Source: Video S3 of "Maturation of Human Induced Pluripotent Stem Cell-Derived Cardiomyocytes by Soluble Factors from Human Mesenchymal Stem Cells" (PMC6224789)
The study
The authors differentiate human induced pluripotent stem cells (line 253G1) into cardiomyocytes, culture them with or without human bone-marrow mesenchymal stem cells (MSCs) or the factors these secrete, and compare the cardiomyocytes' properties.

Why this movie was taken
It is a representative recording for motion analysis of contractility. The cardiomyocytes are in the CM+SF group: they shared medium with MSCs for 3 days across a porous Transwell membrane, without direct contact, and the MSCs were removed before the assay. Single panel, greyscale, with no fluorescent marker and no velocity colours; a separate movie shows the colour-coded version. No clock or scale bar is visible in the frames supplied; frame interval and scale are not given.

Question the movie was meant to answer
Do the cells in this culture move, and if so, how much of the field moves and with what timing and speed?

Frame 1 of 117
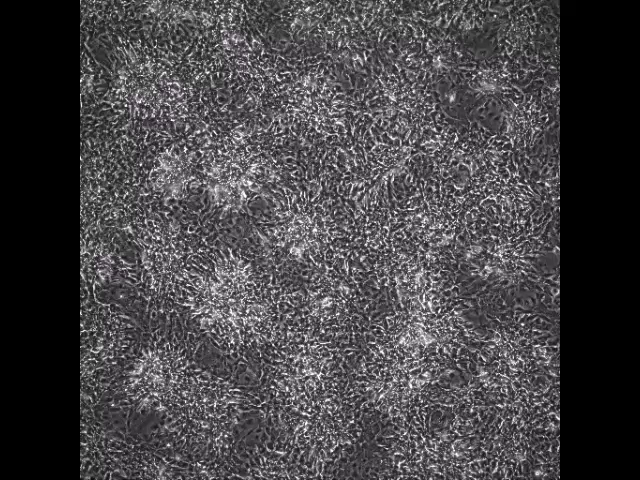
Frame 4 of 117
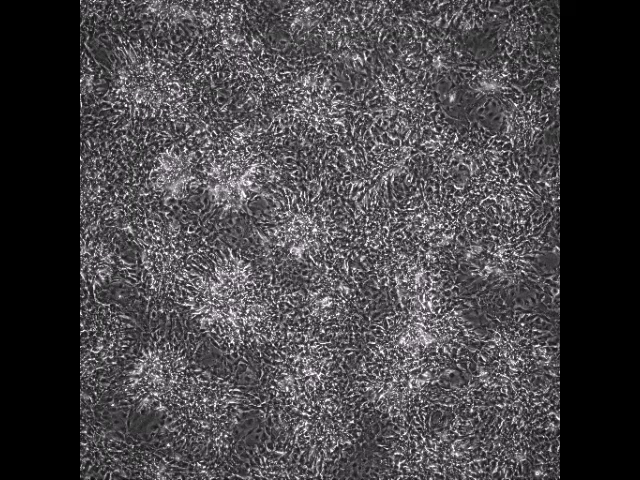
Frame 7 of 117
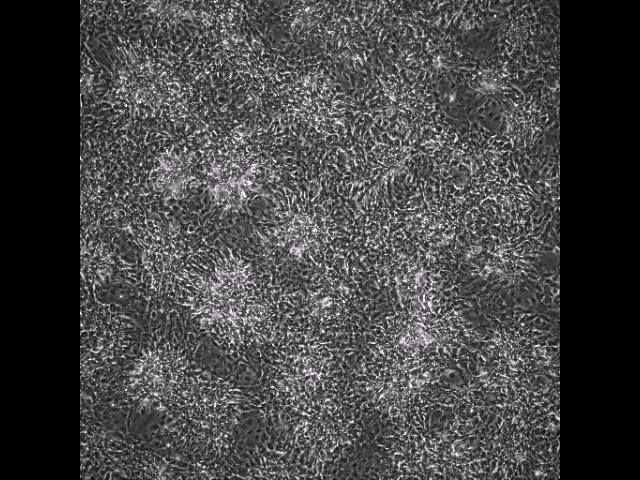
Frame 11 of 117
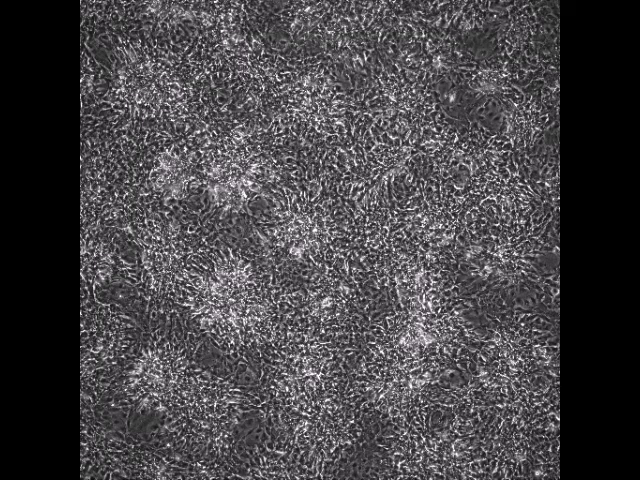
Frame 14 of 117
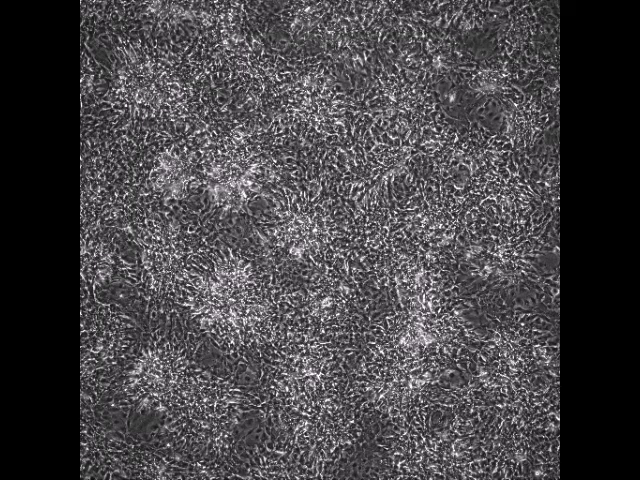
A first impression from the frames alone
Contraction seems to skip the nearer mound: the left-hand paired mound lags both leaders. At frame 14 the corner mound and the right-hand paired mound are about halfway in, while the left-hand paired mound has only just begun, although it lies closer to the corner mound than its partner does. The central mound, also a near neighbour of the right-hand leader, follows about one frame later. A uniform wave spreading from the corner does not easily give this order. Possible causes (inference): excitation enters along the upper edge, a faster conducting tract links the two leaders, the electromechanical delay differs between mounds, or the stronger partner stretches the left mound and delays its visible shortening. The corner lead and the fixed order recur in later beats, but the left partner's lag is recorded in detail for one beat only.

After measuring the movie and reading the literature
Left mound's lag vanishes in authors' velocity movie
In one sheet of beating heart cells, one clump looks about a quarter of a frame later than its twin, but the authors' own speed-coloured version of the same recording shows no such lag in any of eight beats, and video compression could produce some or most of it.

The reader noticed that, as a beat begins, the right-hand of two paired mounds moves with the mound nearest the corner, while the left-hand partner trails although it is closer to that mound.

In the greyscale file this is there. At frame 14 the corner mound has completed 48% of its contraction, the right partner 39%, the left 19% and the central mound 3%. The left partner trails the right in 8 of 8 complete beats, by a mean of 0.26 frame. This is one pair in one recording, and well under one frame.

The decisive check came out against it. The authors' colour velocity movie shows the same recording, processed by their own software. There the left mound is late in 0 of 8 beats: the half-way time is equal or slightly earlier. Just before the main rise, the fast zone stops above both partners; one frame later both are red. Only a faint early lead of the right partner remains (0.17 against 0.13).

Why might greyscale differ? From the frame before each beat to the beat frame, 31-56% of image blocks around the left mound are practically unchanged, against 3-11% around the right. Compression can freeze weakly moving blocks, though truly late motion would look alike. When I made all mounds contract together and encoded the result, MPEG-4 delayed the left by 0.13 frame, harsher MPEG-4 by 0.49, uncompressed by none. Across 34 mounds the simulated bias tracks the real disagreement between the two movies (rho 0.66). Three results count against compression as the full cause: x264 gave little bias, even MPEG-4 explained only about 60% of the disagreement for this pair, and the lag did not depend on distance from a keyframe. The original codec is unknown. The cause of the greyscale lag is therefore inferred, not shown.

Over the field, both movies fit a wave descending from the top left (R2 0.66-0.74). The partners lie at equal depth, so such a wave reaches them almost together; distance from the corner mound is the wrong ruler. Neighbouring mounds differ by a median 0.2 frame around that wave anyway (50 pairs). No stretching of the left mound was detected. Excitation itself was not recorded.

Figure 3 and the supplements show no regional timing. A later study with the same camera plus electrodes already reports that contraction order in such sheets need not follow electrical order.

Conclusion: the wave is real and ordinary in this field; contraction skipping the nearer mound is not supported. The 150 Hz original would settle the rest.

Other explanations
1. Local difference in excitation-contraction delay or coupling between the mounds (about 0.15). For: such variation is reported in similar sheets (PMC7511828); after removing the wave, 50 neighbour pairs here differ by a median 0.20 frame. The L-R difference is at the 74th percentile of these in greyscale and the 0th in colour, so it is not exceptional. Against: no lag in colour, 0 of 8 beats.
2. Faster conducting tract linking corner and R (about 0.07). For: greyscale residuals R -0.42, corner -0.29, L -0.03 frame. Against: colour t50 residuals of L and R are both +0.12.
3. Stronger partner stretches L (about 0.04). L's divergence before contraction is +0.4e-3, noise level, and is already -2.5e-3 at frame b when R is -8.8e-3. A stretch shorter than one frame cannot be excluded; the cutting test cannot be run.
4. Excitation entering along the upper edge: agrees with the wave, but predicts near-equal arrival at L and R, not skipping. Electrical entry itself is untested.

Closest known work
PMC7511828 (opened at matching passages): hiPSC-CM sheets on the same SI8000 at 150 Hz with a microelectrode array. Excitation spread one way, while contractions began with various excitation-contraction intervals and did not necessarily follow electrical order. Same: instrument, cell type, uneven contraction order. Differs: commercial cells, full frame rate, electrical recording, no paired mounds. After this paper nothing general is left as new; only the timing of this single pair, which the colour movie does not support.
PMC10487143 (not opened; abstract only): review of optical mapping in hiPSC-CM monolayers; wave propagation seen with dyes, not motion.

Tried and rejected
Looped footage: frames 13 apart differ and debris drifts, so the beats are real repeats. Beat averaging for finer timing: the period is almost exactly 13 frames, so beats sample nearly the same phase and add little. Disc placement: the greyscale lag survives 10 px shifts and radii of 15-28 px. Point-source fit: no better than a plane. Reversal (R later than L): not claimed, because the colour centroid is biased by R's longer contraction. Dependence on keyframe distance: tested and not found (0.32 v 0.31 frame), which counts against the compression reading.

